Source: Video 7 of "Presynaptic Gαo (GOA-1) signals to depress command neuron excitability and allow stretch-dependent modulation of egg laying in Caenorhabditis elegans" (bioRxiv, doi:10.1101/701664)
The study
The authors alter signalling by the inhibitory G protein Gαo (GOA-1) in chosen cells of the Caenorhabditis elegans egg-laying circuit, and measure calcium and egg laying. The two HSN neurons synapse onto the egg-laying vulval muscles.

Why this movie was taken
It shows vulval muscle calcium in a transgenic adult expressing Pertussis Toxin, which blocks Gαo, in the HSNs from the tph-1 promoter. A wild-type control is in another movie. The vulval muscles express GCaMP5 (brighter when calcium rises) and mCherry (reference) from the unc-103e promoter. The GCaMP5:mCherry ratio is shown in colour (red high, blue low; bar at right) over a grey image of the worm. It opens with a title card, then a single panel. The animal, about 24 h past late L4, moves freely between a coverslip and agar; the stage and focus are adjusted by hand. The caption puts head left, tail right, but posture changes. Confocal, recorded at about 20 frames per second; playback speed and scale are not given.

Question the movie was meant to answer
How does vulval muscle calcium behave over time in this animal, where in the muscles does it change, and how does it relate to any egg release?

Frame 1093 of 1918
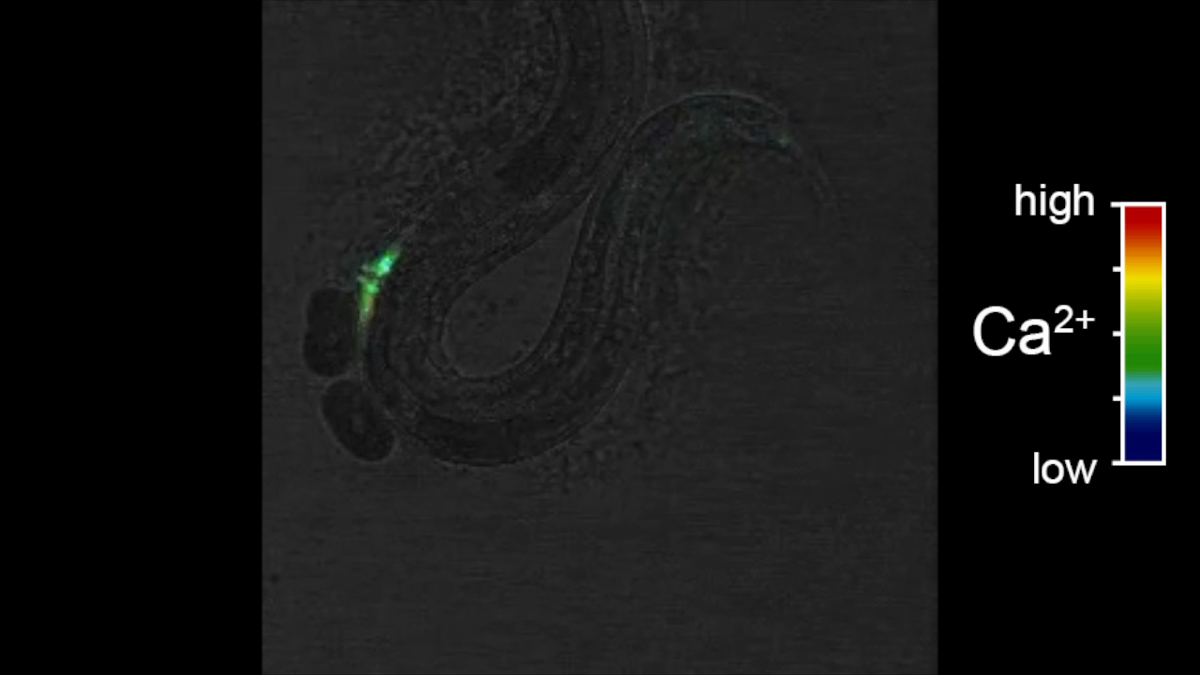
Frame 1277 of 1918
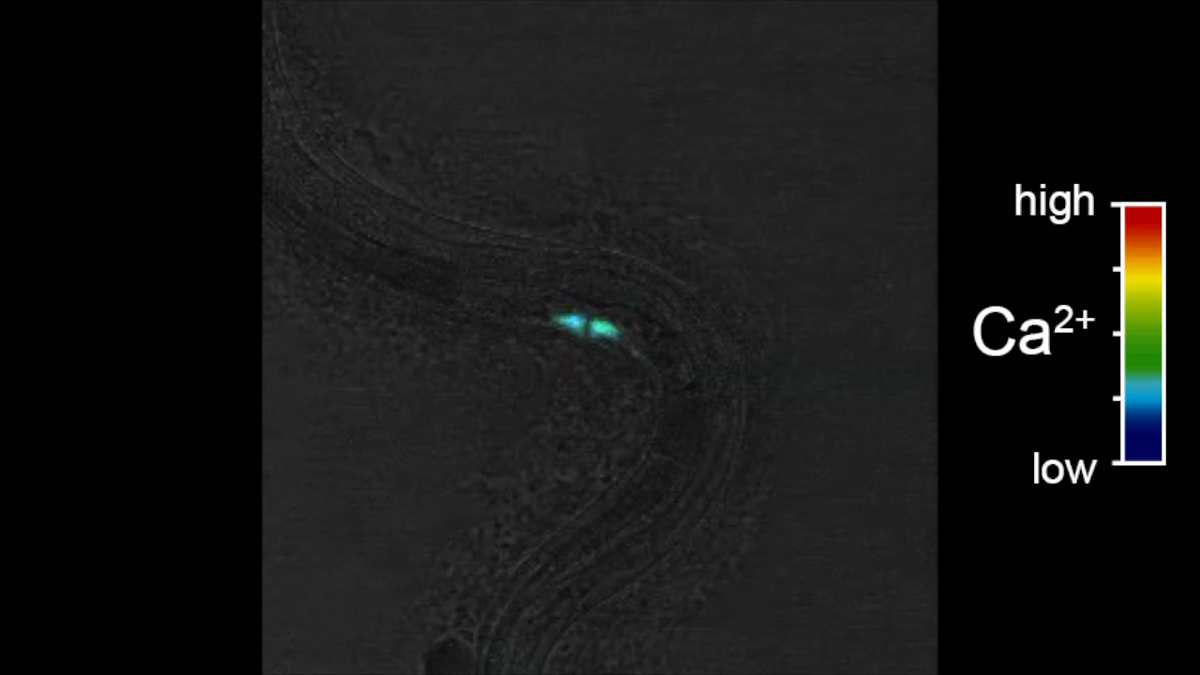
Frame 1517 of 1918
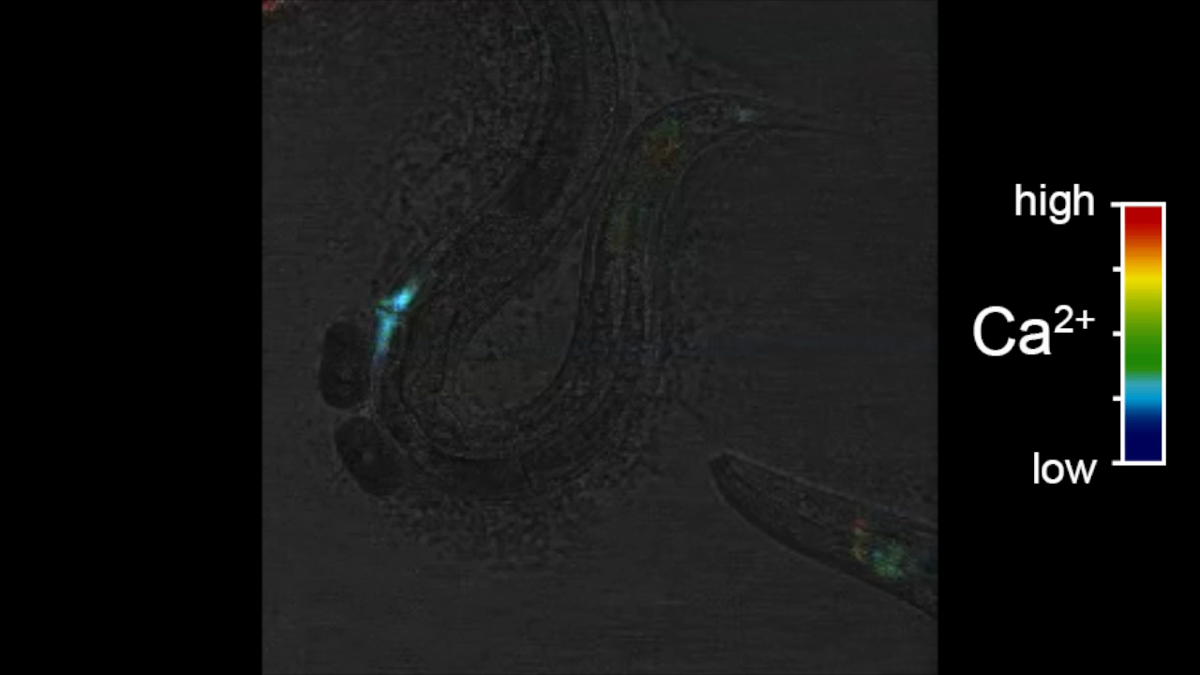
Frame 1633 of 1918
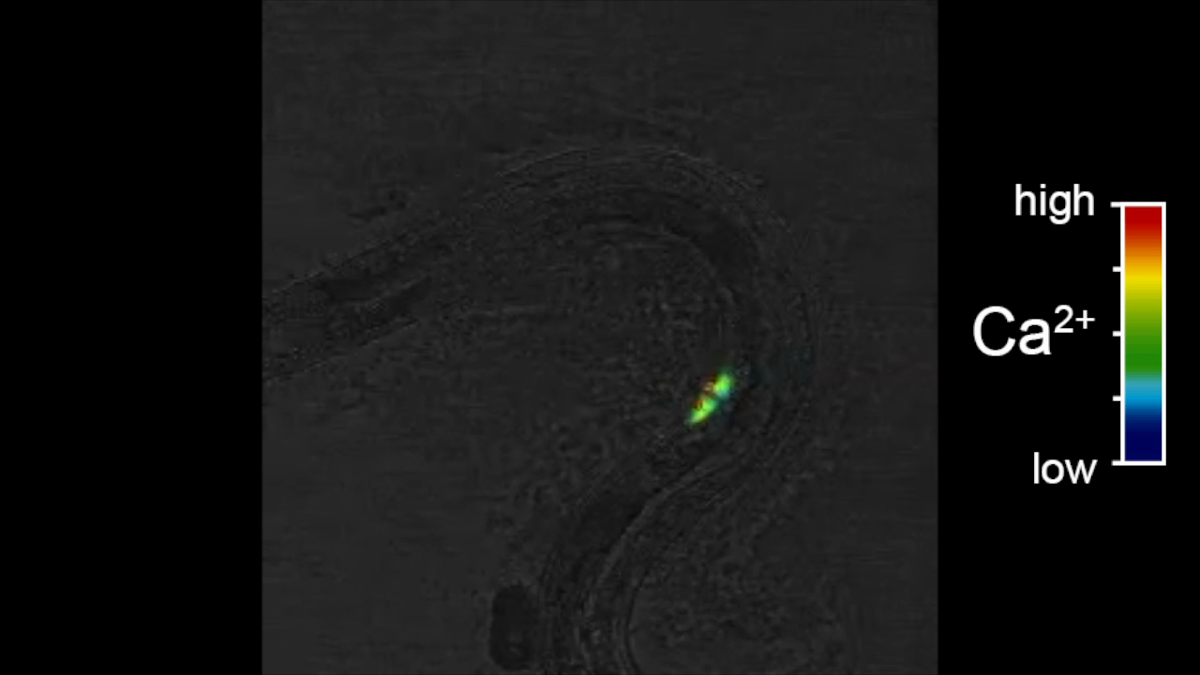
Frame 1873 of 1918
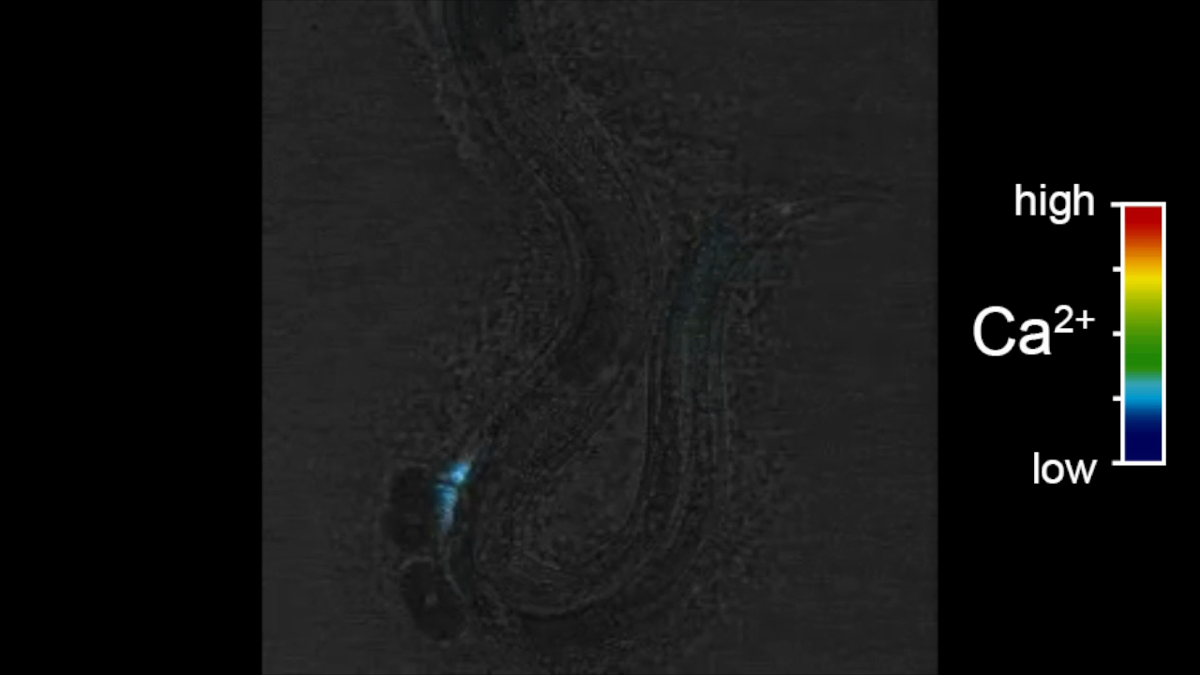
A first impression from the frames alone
Eggs are laid at a very early embryonic stage. Both eggs look scarcely divided: one shows a single pale nuclear area and the other at most two, with no mosaic of small cells. My notes recorded many-celled eggs in the wild-type control. Established knowledge: early-stage eggs are a mark of hyperactive laying. Inference: the eggs spent little time in the uterus, as expected if the HSNs lack Gαo inhibition. This is a more direct sign of the toxin than the transient rate, because the clip comes from an active period. No cleavage is evident before the movie ends, so the stage seen is close to the stage at laying.

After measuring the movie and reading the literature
Toxin worm lays barely divided eggs
Both eggs laid in this movie, by a worm whose egg-laying neurons carry the toxin, look barely divided (about one or two cells), whereas eggs in a normal worm's movie look many-celled, and the source paper already reports this difference for whole populations.

A worm normally holds each fertilised egg in the uterus for a couple of hours (established knowledge), so it lays many-celled embryos. If laying becomes too easy, eggs leave younger. The first reader suspected this in a worm whose HSN neurons express Pertussis Toxin. The suspicion holds, and the paper already shows it in populations.

The limits come first. This is one animal, one event and two eggs. My numerical texture test failed: it ranked a visibly cleaved egg above wild type in peak count, and the lower egg's texture overlaps wild type. Staging therefore rests on visual morphology, and DIC staging cannot be run here. The cause and the uterine dwell time are not tested by the movie.

What is seen: no egg at frame 1017 and two beside the vulva at 1021, during a transient that fills the muscles, with no sign of a splice or repeat. In averages of aligned frames, the lower egg has one pale central area and no dividing wall. The upper egg has two pale spots flanking a short dark bar about two-thirds along its length, with a shallow notch near the middle. The pattern is still there after frame 1380. So 2 of 2 eggs look barely divided.

The other toxin movie agrees, 1 of 1: Video 4's egg has a single wall across it, about two cells. Wild-type Video 5 shows a mosaic of cells in 9 of 10 egg crops; Video 1's eggs are grainy, without resolved cells. The goa-1(n1134) egg is smooth, which is weak support, as poor focus could do it. The egg in the null movie is grainy and of unknown parent; if that animal laid it, it speaks against the pattern.

Two-cell against one-cell for the upper egg is unsettled. Paired spots away from a mid-length notch suggest meeting pronuclei and a pseudocleavage furrow, at 55-60%, but the notch measure has no working positive control. Both readings are early stage.

The cause rests on the paper. Figure 7F plots early-stage eggs with the same HSN toxin: I read about 98% against about 3%. Figure 7E shows few eggs retained, and the text says embryos were laid almost immediately after reaching the vulval opening. Early is defined as eight cells or fewer. The toxin may also be expressed in NSM, and goa-1 nulls lacking HSNs still lay early eggs, so early eggs mark hyperactive laying rather than HSN specifically.

Verdict: observation confirmed, interpretation supported for this strain, result in the source paper. Only the direct view of two such eggs emerging is added; near-simultaneous double lays are published.

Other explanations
1. Upper egg is two-cell (about 35-40%): for, two pale areas separated by a dark line; against, the line is short and the notch lies elsewhere. Either way it is early stage.
2. Eggs with more cells blurred by focus or compression (about 5%): for, small upscaled images and a texture test that did not discriminate; against, the nuclear pattern persists across about 400 frames and the wild-type mosaic in Video 5 survives similar imaging.
3. Unfertilised oocytes (about 2%): against, firm oval outlines with a bright rim and a stable internal pattern, though the shell is not resolved.
4. Chance, age or mounting rather than toxin (about 5%): wild-type adults lay a few per cent of eggs early; against, imaging age is about 24 h for all adults, and the wild-type movies.
5. Toxin acting outside HSN (about 5%): the transgene may also be expressed in the NSMs, as the paper notes. The movie cannot test this; Fig 7E, where loss of the HSNs leaves many eggs retained despite the toxin, favours HSN.

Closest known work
Source preprint 10.1101/701664, opened: same toxin, same cells, same result, in at least 100 eggs per strain by its Methods. Left as new: only a view of two such eggs emerging during vulval muscle calcium imaging.
PMC6363226, nearest other paper, opened: same logic and 8-cell cutoff; overexpressing the HSN neuropeptide NLP-3 gives >80% early eggs against about 5%; it also marks two eggs laid nearly simultaneously in one transient. Different manipulation.
PMC5142809, opened for keywords, no match on Pertussis or early stage: circuit background only.
PMC10823792, search result only: hyperactive laying from other channels.
Tanis 2008, Koelle and Horvitz 1996 and Bany 2003 are known here only as cited by the source; searches did not return them.

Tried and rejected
A segmentation-based alignment failed on most frames and crashed; replaced by translation-aligned averages. Texture and peak counts did not separate wild-type mosaics from the cleaved Video 4 egg or from the two eggs here, so a numerical claim of fewer cells is dropped. The notch fit failed on 3 of 3 Video 4 frames, 1 of 5 lower-egg frames and 1 upper-egg frame, and 1 other upper-egg fit fell at the wrong place, so notch regression is not claimed. Three goa-1(n1134) crops in a check missed the egg (blank background) and are not used. A splice or repeated frames as the source of the sudden pair found no support. 'No cleavage before the end' carries little weight: if playback is real time at about 20 fps, the eggs are watched for under a minute.

